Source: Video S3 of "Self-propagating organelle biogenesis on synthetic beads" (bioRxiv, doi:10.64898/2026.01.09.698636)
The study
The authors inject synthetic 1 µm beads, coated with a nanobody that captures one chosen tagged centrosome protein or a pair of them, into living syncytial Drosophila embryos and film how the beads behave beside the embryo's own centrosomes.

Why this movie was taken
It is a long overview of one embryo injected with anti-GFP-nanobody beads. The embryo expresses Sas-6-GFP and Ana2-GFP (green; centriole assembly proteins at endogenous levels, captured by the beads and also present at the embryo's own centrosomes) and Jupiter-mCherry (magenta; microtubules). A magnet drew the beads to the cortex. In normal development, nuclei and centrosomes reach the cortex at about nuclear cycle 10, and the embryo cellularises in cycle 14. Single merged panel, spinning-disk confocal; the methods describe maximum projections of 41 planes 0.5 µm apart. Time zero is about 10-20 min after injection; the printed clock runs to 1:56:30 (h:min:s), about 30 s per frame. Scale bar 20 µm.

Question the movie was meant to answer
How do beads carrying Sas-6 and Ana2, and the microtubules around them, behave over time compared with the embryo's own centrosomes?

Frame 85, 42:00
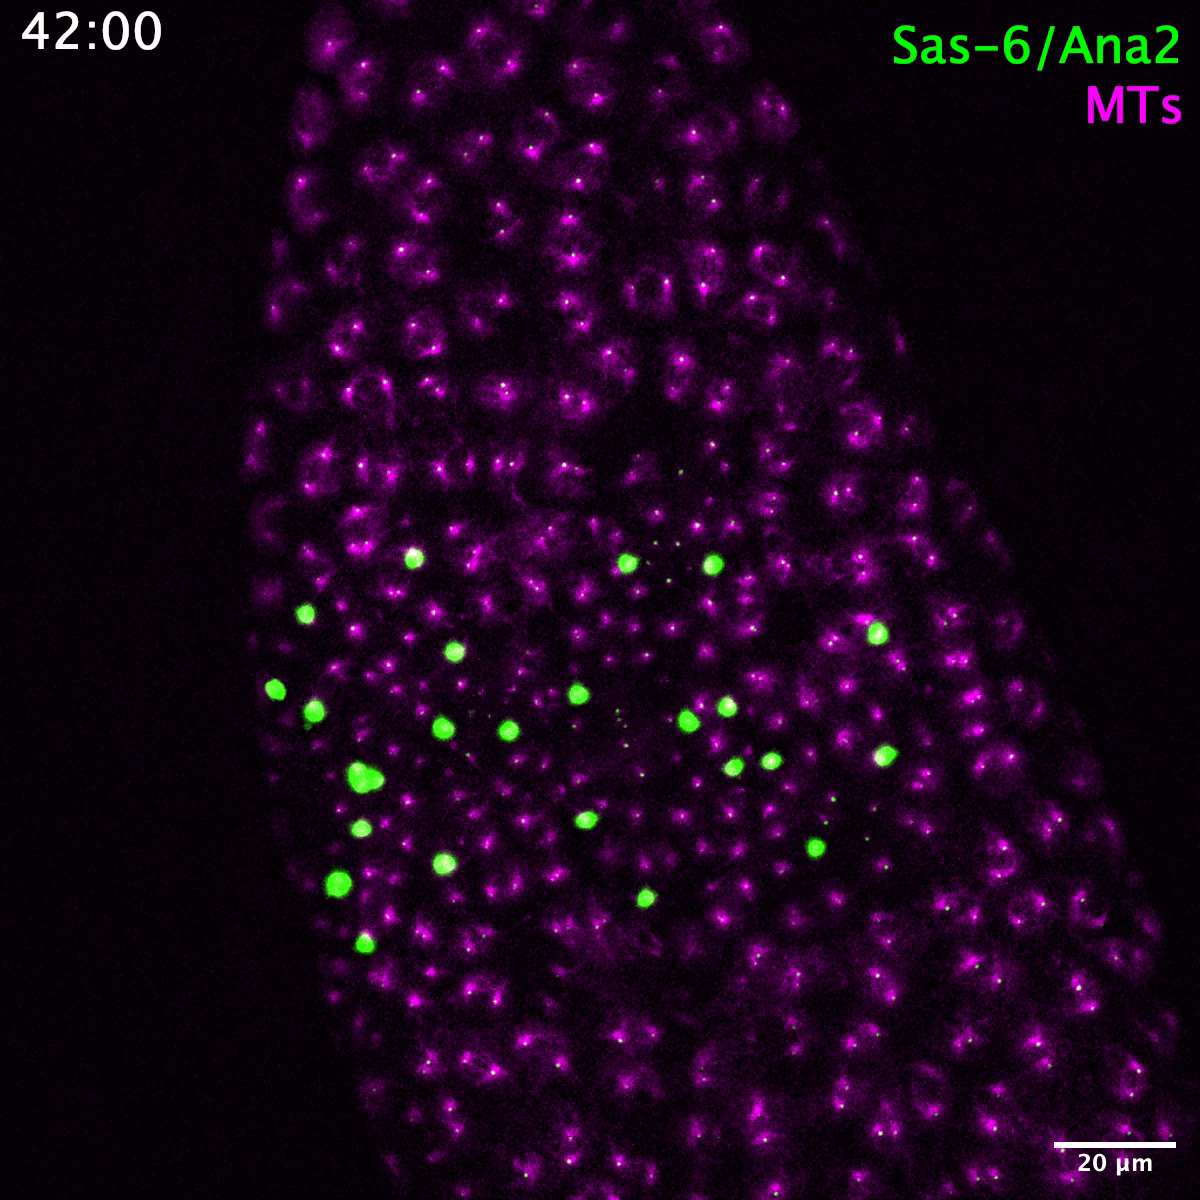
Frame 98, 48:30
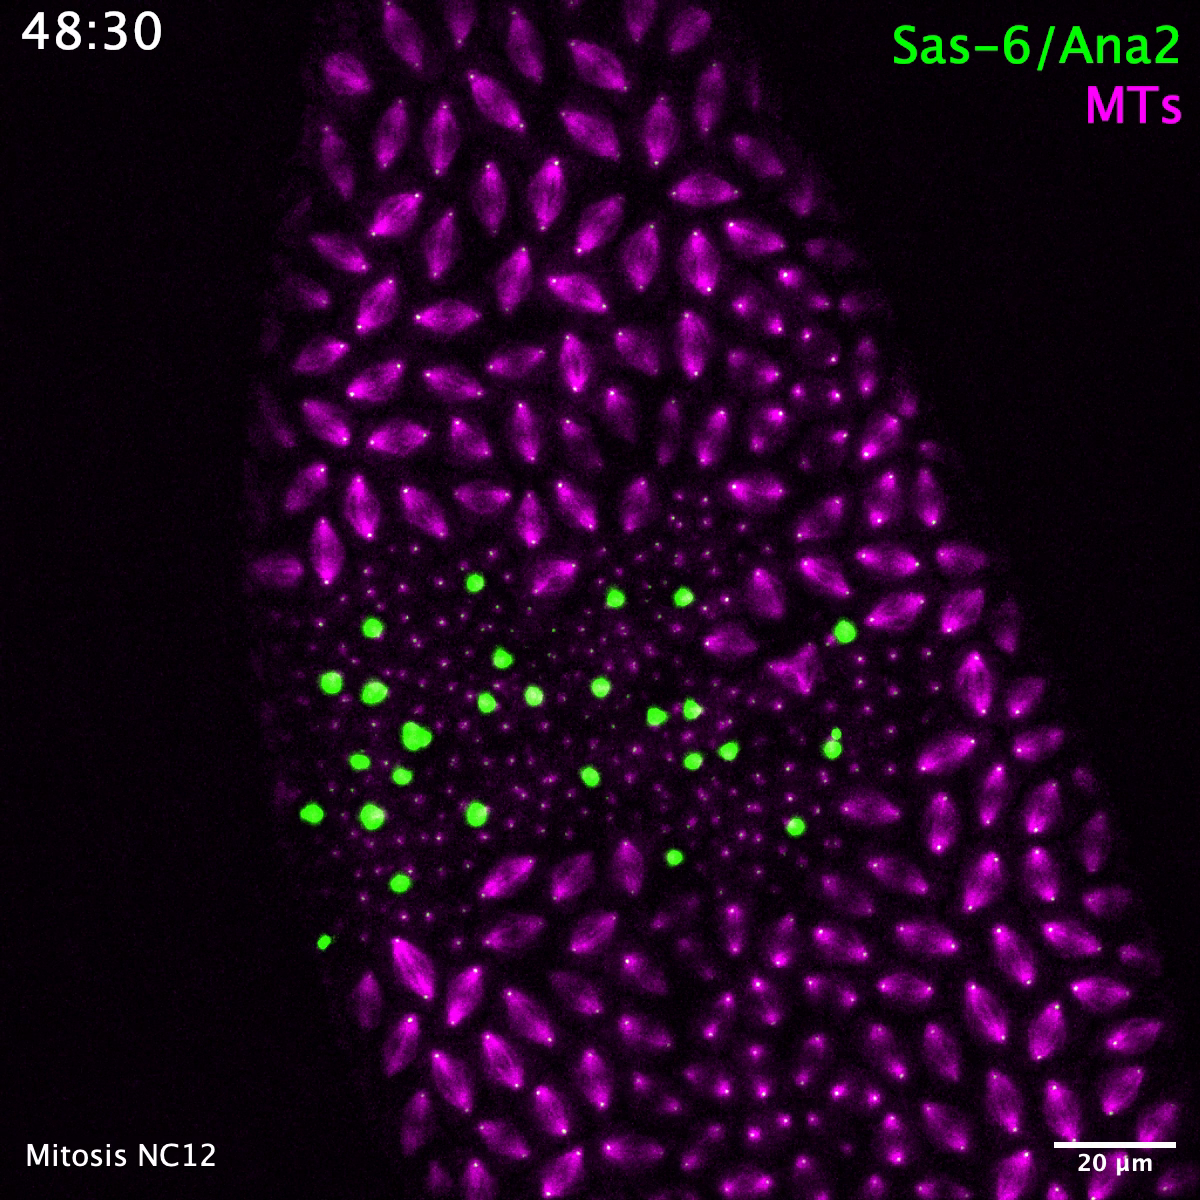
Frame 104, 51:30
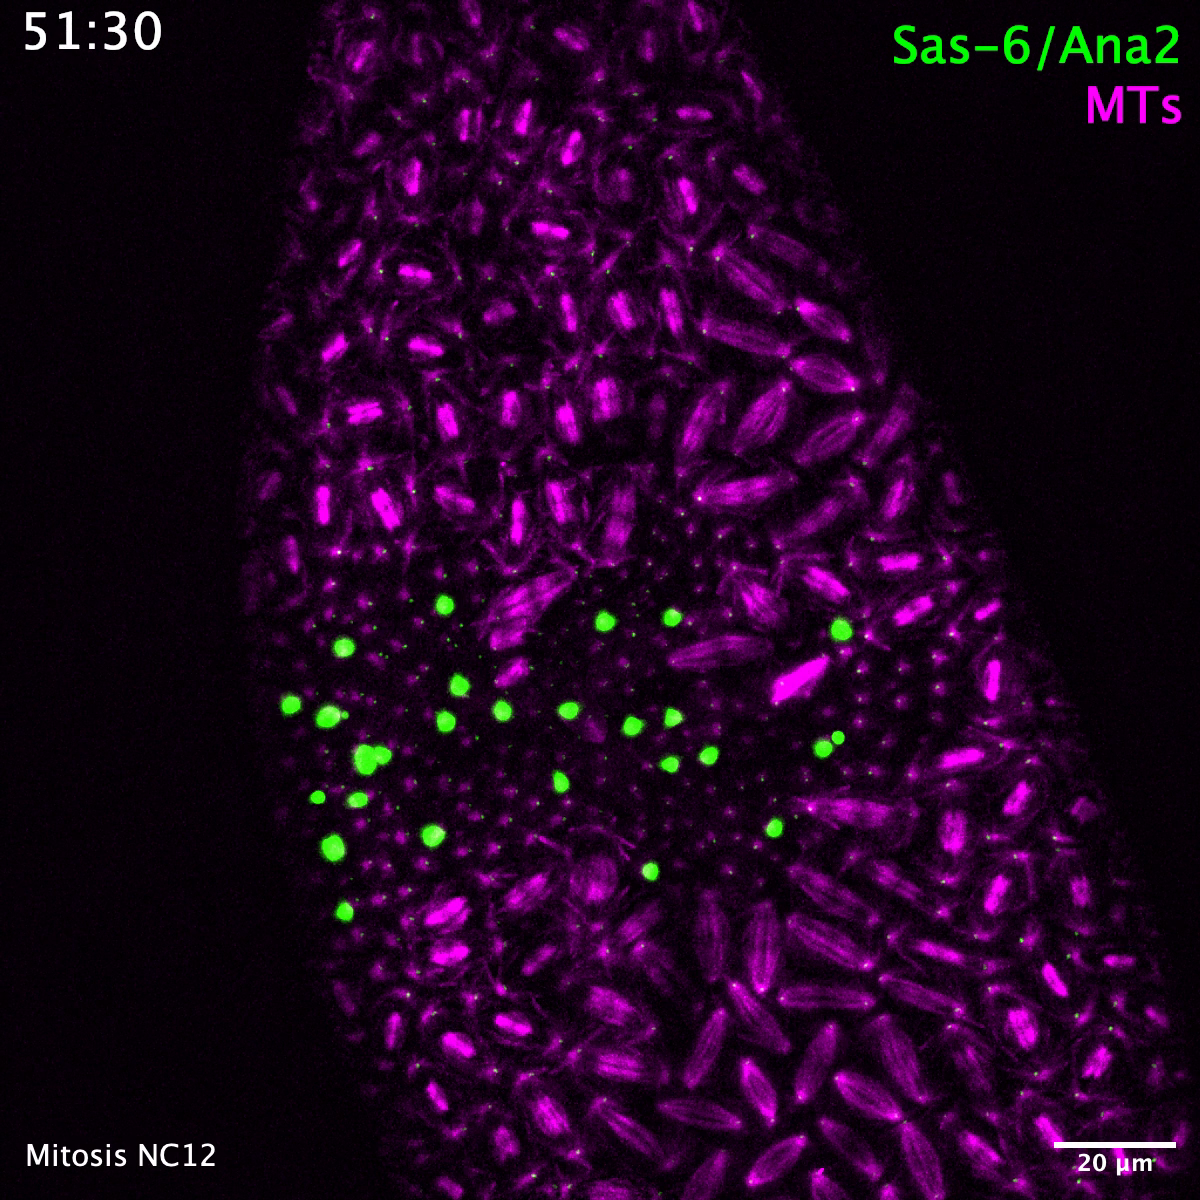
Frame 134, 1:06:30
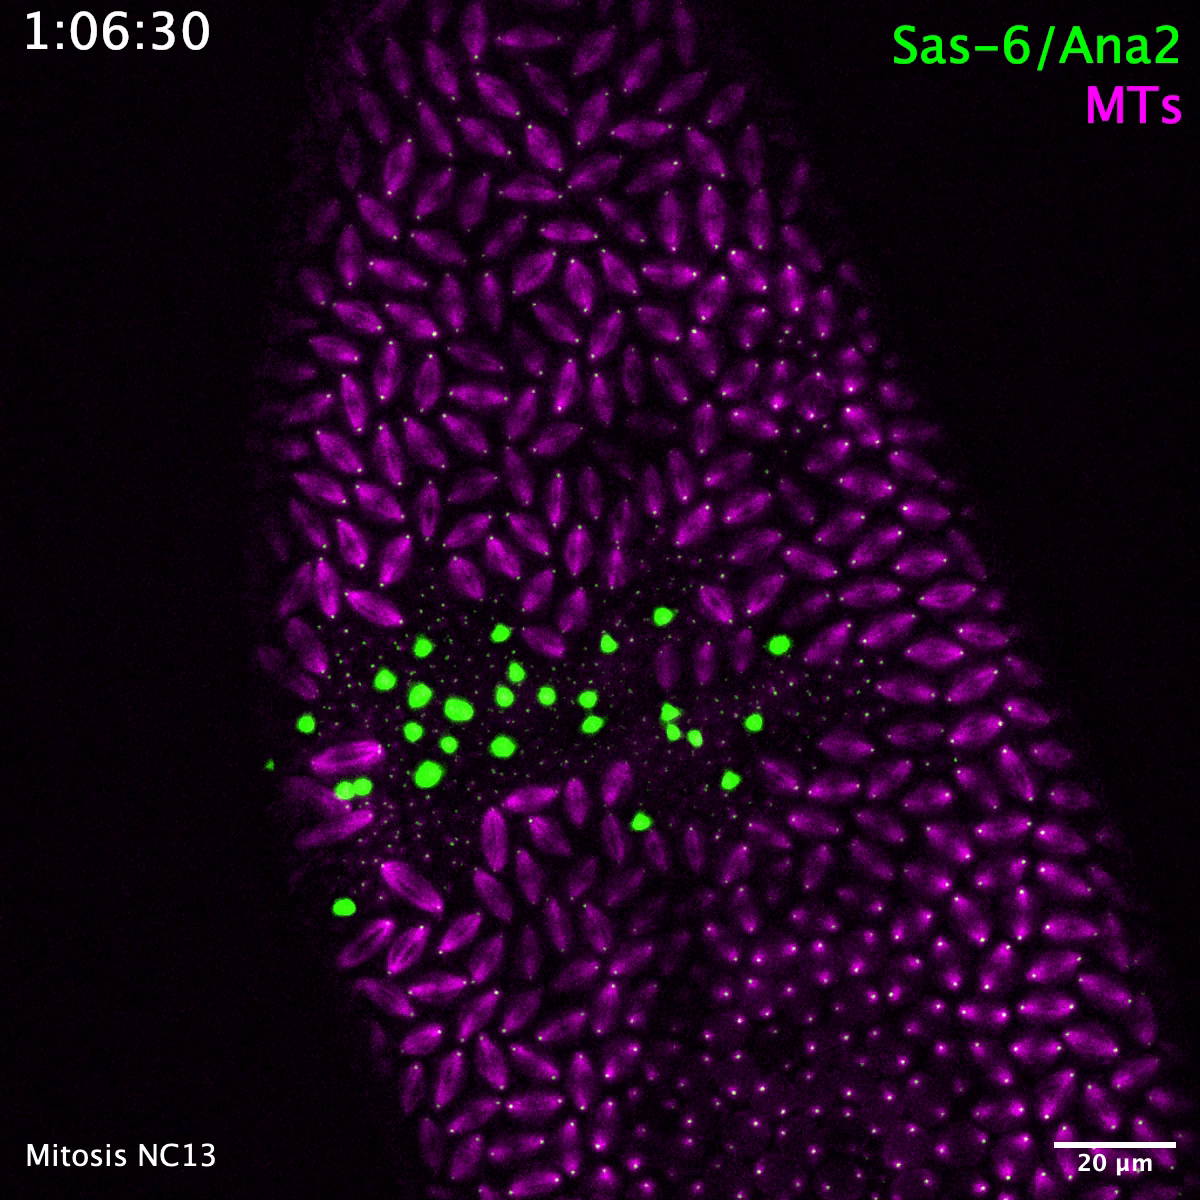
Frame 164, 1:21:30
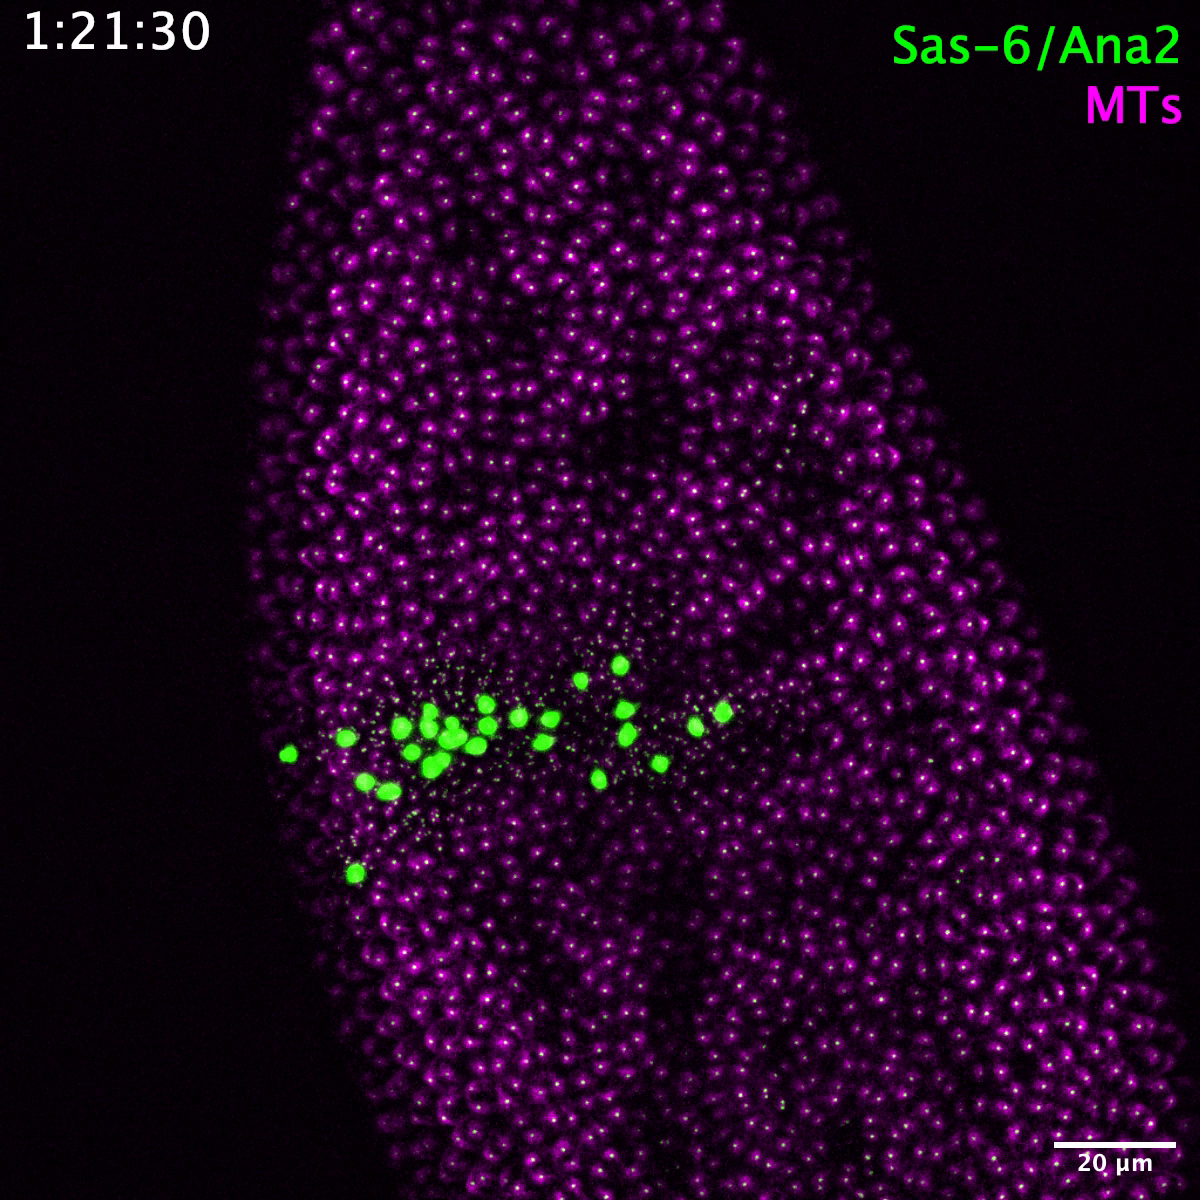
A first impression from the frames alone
Free dots multiply about once per cycle without visible nuclei, then stop in cycle 14. Seen: at 42:00-44:00 several free asters hold paired dots that move apart into two asters. The notes put dot numbers up by about half in each of interphases 12, 13 and early 14, then level. Most of the zone has no visible nucleus or spindle. Established: centrioles normally duplicate once per cycle. Inference: the particles behave like self-duplicating centrosomes licensed by the cytoplasmic clock. The rise of only about half instead of doubling is itself unexplained: some may be incompetent, lost to depth, or unresolved as pairs.

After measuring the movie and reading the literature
Bead-born centrosome-like dots multiply each cycle, then stop
Near protein-coated beads in a fly embryo, small centrosome-like dots can split after mitosis and their number rises about 1.7 to 1.9 fold in each of two cycles before levelling in cycle 14, a behaviour that the source paper already reports.

The decisive test, following each dot through mitosis, did not succeed here. In the crowded bead zone an automatic tracker scored 23-32% of kept dots as splitting after mitosis 13, against 17-22% in windows without splitting; endogenous centrosomes scored 71-81%. A pair test also failed to show an excess in the zone. These results are against zone-wide doubling at that transition, or show that the dots are too crowded to resolve. The movie alone cannot say which.

What is seen is narrower. Two free dots were followed by eye from one to a lasting pair, one after mitosis 11 and one after mitosis 12. About four neighbours of the second stayed single. I did not tally the rest.

Dot numbers in the zone of this one embryo were 82, 153 and 264 in interphases 11, 12 and 13, rises of 1.87 and 1.72 fold that hold over a threefold threshold range. Endogenous centrosomes counted the same way rose 2.0 and then 1.7-1.8 fold. The first reader's 'about half' therefore undercounts these cycles; the microtubule asters, which do rise about half, may be its source. It overstates early cycle 14, where the zone count is flat (264 to 246) while its area halves and beads, crowding and loss hide dots. Later in cycle 14 the count drifts up about 20% without a step; endogenous windows drift 7-15%.

Splitting is visible in three of three opened movies with working Plk4 (S4, S5, S6), and the one that reaches cycle 14, S5, levels. In the one Plk4-depleted movie, S15, no shed dots are visible by eye. Shedding around beads at frames 34-45 precedes the endogenous asters filling the field, but the origin of individual later dots is untested, as is control by the cytoplasmic clock.

The source paper settles most of this. It traces particles through four duplications, says that all duplication ceases as the embryo cellularises, citing this movie, finds none in cycle 14 among at least 200 particles in five embryos, and describes dim particles that fail. Centrosome duplication without nuclear division is known from gnu embryos, and an intrinsic, variable decision to duplicate from cyclin-depleted embryos.

The biology is therefore already reported. What is left, the fraction that duplicates per cycle, is not measured reliably here and does not merit follow-up from this movie.

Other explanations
1. Continued bead shedding. The paper notes new CLiPs later in S4; contributes an unmeasured share. As sole cause about 4%, because two followed dots split.
2. Stranded or immigrant endogenous centrosomes. Not excluded dot by dot; asters surround beads at frames 34-45, before endogenous asters fill the field. As main cause about 6%.
3. Compaction. Area falls while counts rise in 12 and 13, so it can add some dots by inflow to a moving hull; it dominates in early 14, when area halves. As the whole effect about 3%.
4. Dim dots becoming detectable. Contributes; ratios change little over thresholds 6-20.
5. Many dots in the zone truly fail to duplicate, especially at 13-14. The tracking result fits it, crowding mimics it, and the paper reports a non-duplicating class (Fig 3B,D; S3). Compatible with the main explanation; fraction unresolved.

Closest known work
Nearest: the source preprint 10.64898/2026.01.09.698636 (opened in passages), same movie and same finding; nothing new left except an imprecise population growth factor.
PMC10911390 (opened, passages): centrosomes duplicate and separate without nuclear division in gnu fly embryos; endogenous centrosomes, no beads.
PMC7327525 (opened, passages): in cyclin-depleted, interphase-arrested fly embryos some centrioles duplicate stochastically, largely by an intrinsic decision; endogenous centrioles, arrested cycle.
PMC7328145 (opened, passages): overexpressed Sas-6/Ana2 particles recruit PCM but are not centrioles; no beads.
PMC4046630, PMC9014216: abstracts only, not opened.

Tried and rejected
Hull segmentation failed first and was rewritten. Magenta counts are confounded by spindles in mitosis and by haze in 14. Pair fraction showed no clear excess in the zone. Automatic tracking was validated only on endogenous centrosomes at 13-14 and is inconclusive in the zone; at 104-114 it lost 104 of 124 zone tracks. My first draft misquoted its split shares; they are corrected here. S15 dot counts (518 falling to 195) are noise and were discarded, so its absence is by eye only. No repeated frames (minimum difference 4.6). Not runnable from a projected 30 s movie: 3D lineages, bead-protein photoconversion, cycle arrest.

